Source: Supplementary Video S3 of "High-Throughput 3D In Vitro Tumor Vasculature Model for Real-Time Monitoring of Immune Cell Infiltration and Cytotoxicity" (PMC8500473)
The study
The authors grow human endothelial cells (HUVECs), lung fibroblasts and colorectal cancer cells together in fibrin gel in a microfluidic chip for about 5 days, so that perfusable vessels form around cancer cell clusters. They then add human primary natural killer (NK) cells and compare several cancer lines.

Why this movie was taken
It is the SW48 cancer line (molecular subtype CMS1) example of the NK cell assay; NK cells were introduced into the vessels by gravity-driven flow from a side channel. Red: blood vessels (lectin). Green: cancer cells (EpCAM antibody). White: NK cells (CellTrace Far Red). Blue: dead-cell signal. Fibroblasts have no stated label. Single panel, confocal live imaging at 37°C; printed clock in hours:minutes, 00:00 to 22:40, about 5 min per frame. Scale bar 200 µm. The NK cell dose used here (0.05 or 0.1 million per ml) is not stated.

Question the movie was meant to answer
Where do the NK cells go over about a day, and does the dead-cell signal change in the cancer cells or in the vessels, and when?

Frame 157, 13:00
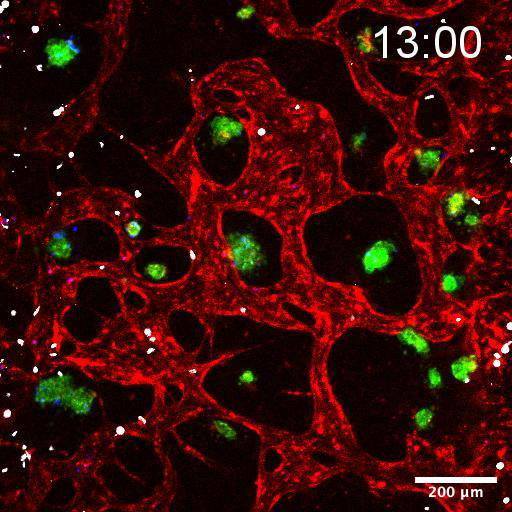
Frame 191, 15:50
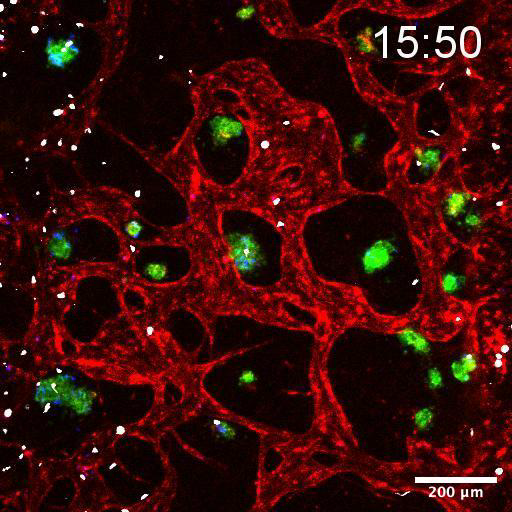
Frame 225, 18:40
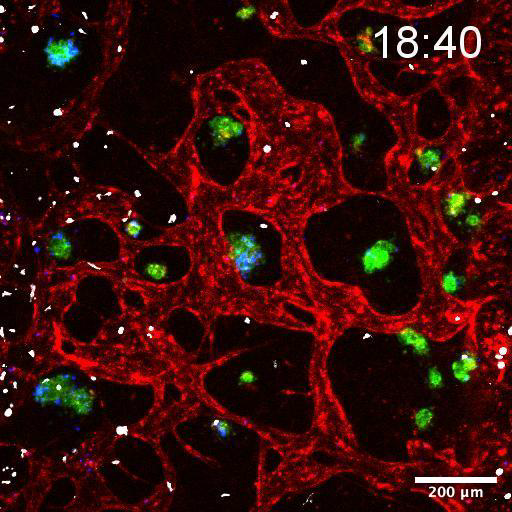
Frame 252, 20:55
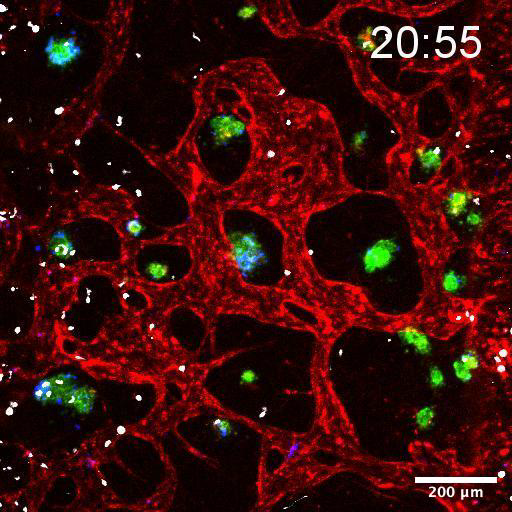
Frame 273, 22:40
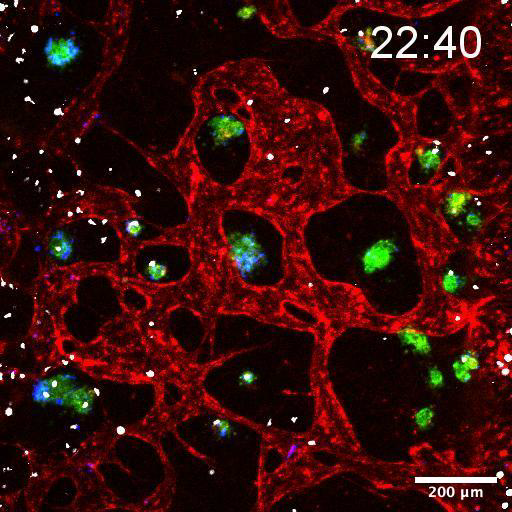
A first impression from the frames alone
NK cells appear to use an endothelial sprout as a track into the gel. Frames: an NK cell lies at the sprout base at 16:50, and by 17:25 an elongated NK cell lies further out aligned with it; another is on the sprout at 19:25. NK cells then appear in the gel of this island, and its small cluster, unmarked for most of the day, is occupied from about 21:10 and marked by about 22:10-22:25. Inference: sprouts may guide leukocytes by contact or adhesion, or leak at the tip and serve as exits. Chance alignment and passage at another depth remain possible.

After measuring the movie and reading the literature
Endothelial sprout is not shown to guide NK cells
Frame by frame, the killer cells seen on one thin vessel sprout are different cells that meet it briefly and in opposite directions, and the cell that reaches the nearby cancer cluster is first seen near the opposite vessel wall.

First, what could not be tested: there is no depth in this movie, and too few entries (about six) to compare exits at sprouts with exits per length of wall. The verdict is therefore that the track idea is unsupported, not that it is disproved.

The idea was that NK cells use a thin endothelial sprout as a way into one gel island and so reach its small cancer cluster. The stills behind it are genuine: a blind sprout, an NK cell at its base at 16:50, and one lying along it at 17:25. The sequence joining them does not hold. The base cell returns into the vessel sheet. A second cell comes from the left, is already over the gel pocket beside the sprout, lies along the sprout for about two frames and leaves near the tip. The other example is the reverse: a cell from the upper wall meets the sprout half-way, moves toward its base and is off it by 19:25. So of two cells along the sprout, one went each way and neither went on to the cluster. The cell that docks at 21:10 is first seen near the lower wall. Another had crossed the island from 13:20, entering at the right wall.

Counts agree. The sprout has 6 moving steps nearby, 3 aligned; same-shape lines placed within the same island have a median of 10, 3 aligned. Three sprouts here give 12 of 28 aligned (p=0.19), three in LoVo 17 of 44 (p=0.28), together 29 of 72 (p=0.13). Against this reading, all these fractions exceed one third and one narrower radius gives 9 of 16, p=0.050, so weak two-way guidance stays open. The same measure finds 44-48% of steps along the wall just inside vessels, against 33-34% shuffled, in three movies; confinement may explain that.

The cluster's dead-cell signal does rise in the last few frames, but the size depends on how much of the NK cell is masked: 15 to 25, or 15 to 20 with a wider mask. Comparison clusters show no such rise. Killing is likely, not measured cleanly.

What remains is ordinary. The paper already reports NK cells leaving and re-entering vessels. Cells following pericyte or stromal tracks are known elsewhere, so the idea is reasonable, but two cells on one sprout do not show it.

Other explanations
1. Brief contact guidance in either direction (about 15%). For: both cells follow the sprout for about two steps (209-211, 229-231); 9/16 at 5 px. Against: 12/28 at 8 px and 17/44 in LoVo, not different from chance.
2. Sprout as favoured exit or leaky tip (about 2%). Against: the first cell is over the gel pocket beside the sprout before it touches it, the second comes from the upper wall; other entries appear at right and lower walls. The formal test, exits per wall length, was not run: about six entries and no depth.
3. Cells above or below the sprout, so no contact at all (part of the best explanation). Needs z-stacks; cannot be tested.
4. Drift or repeated frames: rejected.

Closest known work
PMC8500473 (opened): same experiment, reports NK cells leaving and re-entering vessels; nothing on sprouts found. PMC9672103 (opened, passages): nearest for cells using a process as a track; neutrophils crawl along pericyte processes to exit hotspots in mouse venules, with counts; here NK cells, endothelium, no effect shown. PMC7237890 (opened, passages): T cells follow stromal-cell-coated perivascular paths in spleen. PMC10119234 (opened, passages): angiogenic tumour endothelium poorly adhesive to leukocytes, which argues against sprouts as favoured sites. No direct match among the results of checks. What is left as new: nothing that the data support.

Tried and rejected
Automatic sprout segmentation returned mostly wall fragments, so six processes were traced by hand, without blinding. A check was a syntax error. The comparison cluster of a check was misplaced and is replaced by three verified ones in a check. Linking at 5 min can swap identities; key routes were read by eye at full frame rate. Faint cells near the lower wall at frames 237-251 flicker, so the docking cell's entry through that wall is likely but has gaps.

